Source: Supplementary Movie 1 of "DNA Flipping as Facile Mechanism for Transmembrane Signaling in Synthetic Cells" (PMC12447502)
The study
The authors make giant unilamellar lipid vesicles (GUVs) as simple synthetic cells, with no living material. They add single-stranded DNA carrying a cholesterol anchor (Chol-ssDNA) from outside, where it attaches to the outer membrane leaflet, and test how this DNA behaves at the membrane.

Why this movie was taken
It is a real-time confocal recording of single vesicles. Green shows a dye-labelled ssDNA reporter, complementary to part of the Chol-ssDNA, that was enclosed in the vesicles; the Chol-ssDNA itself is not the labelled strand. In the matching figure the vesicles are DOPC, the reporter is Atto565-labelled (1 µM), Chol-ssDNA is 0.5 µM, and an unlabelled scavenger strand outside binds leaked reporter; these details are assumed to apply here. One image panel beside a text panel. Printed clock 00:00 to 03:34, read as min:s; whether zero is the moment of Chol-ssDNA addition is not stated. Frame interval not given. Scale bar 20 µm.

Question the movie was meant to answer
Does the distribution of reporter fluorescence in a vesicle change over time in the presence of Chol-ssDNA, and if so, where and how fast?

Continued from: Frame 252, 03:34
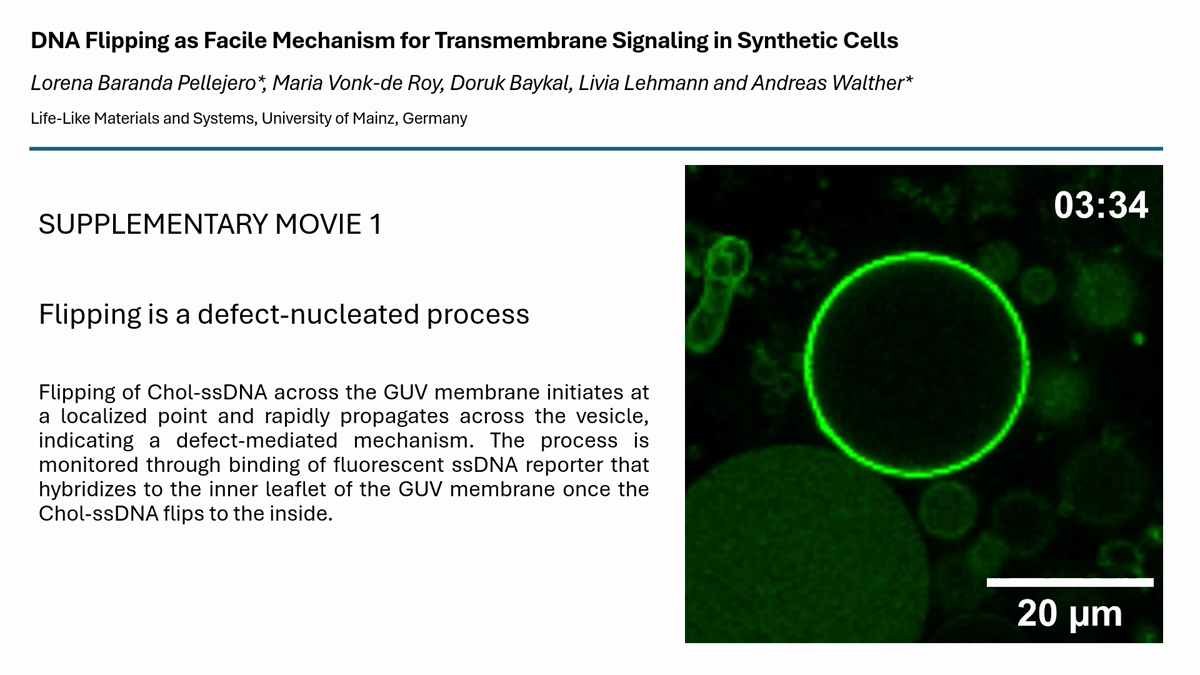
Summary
These synthetic cells are lipid vesicles enclosing a labelled ssDNA reporter, with complementary Chol-ssDNA outside. The bilayer normally keeps the strands apart; once Chol-ssDNA reaches the inner leaflet, reporter is captured there. From 00:00 to about 01:00 the central vesicle waited with a filled lumen and no rim, although free reporter must have met its membrane many times. By 01:03 a faint arc of captured reporter appeared on one side, away from any visible contact. It reached about half the outline by 01:10 and closed into a ring by 01:21-01:23, its ends slowing as they went. The lumen dimmed almost evenly, because free reporter mixes quickly whereas its membrane partner entered locally; it fell to about a quarter of its starting signal by 01:23 and a tenth by the end. By about 01:37 the opposite side had caught up, probably through lateral diffusion plus some late capture. The entry flank later looked dimmer than the rest and then recovered, probably an optical effect. The rim persisted to 03:34 without visible shrinkage. The large neighbour stayed filled and rimless throughout. Other vesicles were already rimmed at the start, but their history is unseen.

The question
Yes: reporter moves from the lumen to the membrane, beginning on one side about a minute into the recording and encircling the vesicle in roughly 20 s. The movie shows this redistribution clearly. The filled lumen at 00:00 and 00:57 gives the starting state, 01:03 to 01:23 the local start and spread, and 01:50 to 03:34 the stable end state.

The mechanism is only partly answered. A local start supports defect nucleation, but the defect is unseen. The pace and slowing of the arc would fit diffusion from one spot at about 8 µm²/s, near the top of published DOPC lipid values (PMC7322398), yet propagating flipping is not excluded. Some leakage and outer binding also remain possible. Only one vesicle switches clearly in view, some small neighbours blur and cannot be followed, there is no control without Chol-ssDNA, and the waiting time after addition is unknown.

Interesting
First, the switch does not pass to the adjacent membrane: the large neighbour drifts into contact during it and stays unswitched about 150 s after it begins. Each membrane may need its own rare trigger. I am moderately confident, from one pair. Triggers may still come from outside: another movie of the study shows a vesicle gaining a rim after its neighbour bursts. Waiting times from many vesicles, compared across membrane area and Chol-ssDNA dose, would test this.

Second, the vesicle keeps its size and outline while, at the assumed concentration, perhaps millions of strands become accessible inside. The opening may be small, transient or selective for anchored DNA. The intact outline is clear, but selectivity is a guess, since small pores can leak without visible shrinkage. Inert dyes of several sizes, enclosed and outside, would reveal pore size and resealing.

Third, a small vesicle below the contact shows a faint rim around a filled lumen from about 02:32 to 03:34, without progress. Capture may stop short when little Chol-ssDNA enters, although weak outer binding could look the same. Confidence is low. A membrane-impermeant quencher or nuclease added outside would distinguish the leaflets.

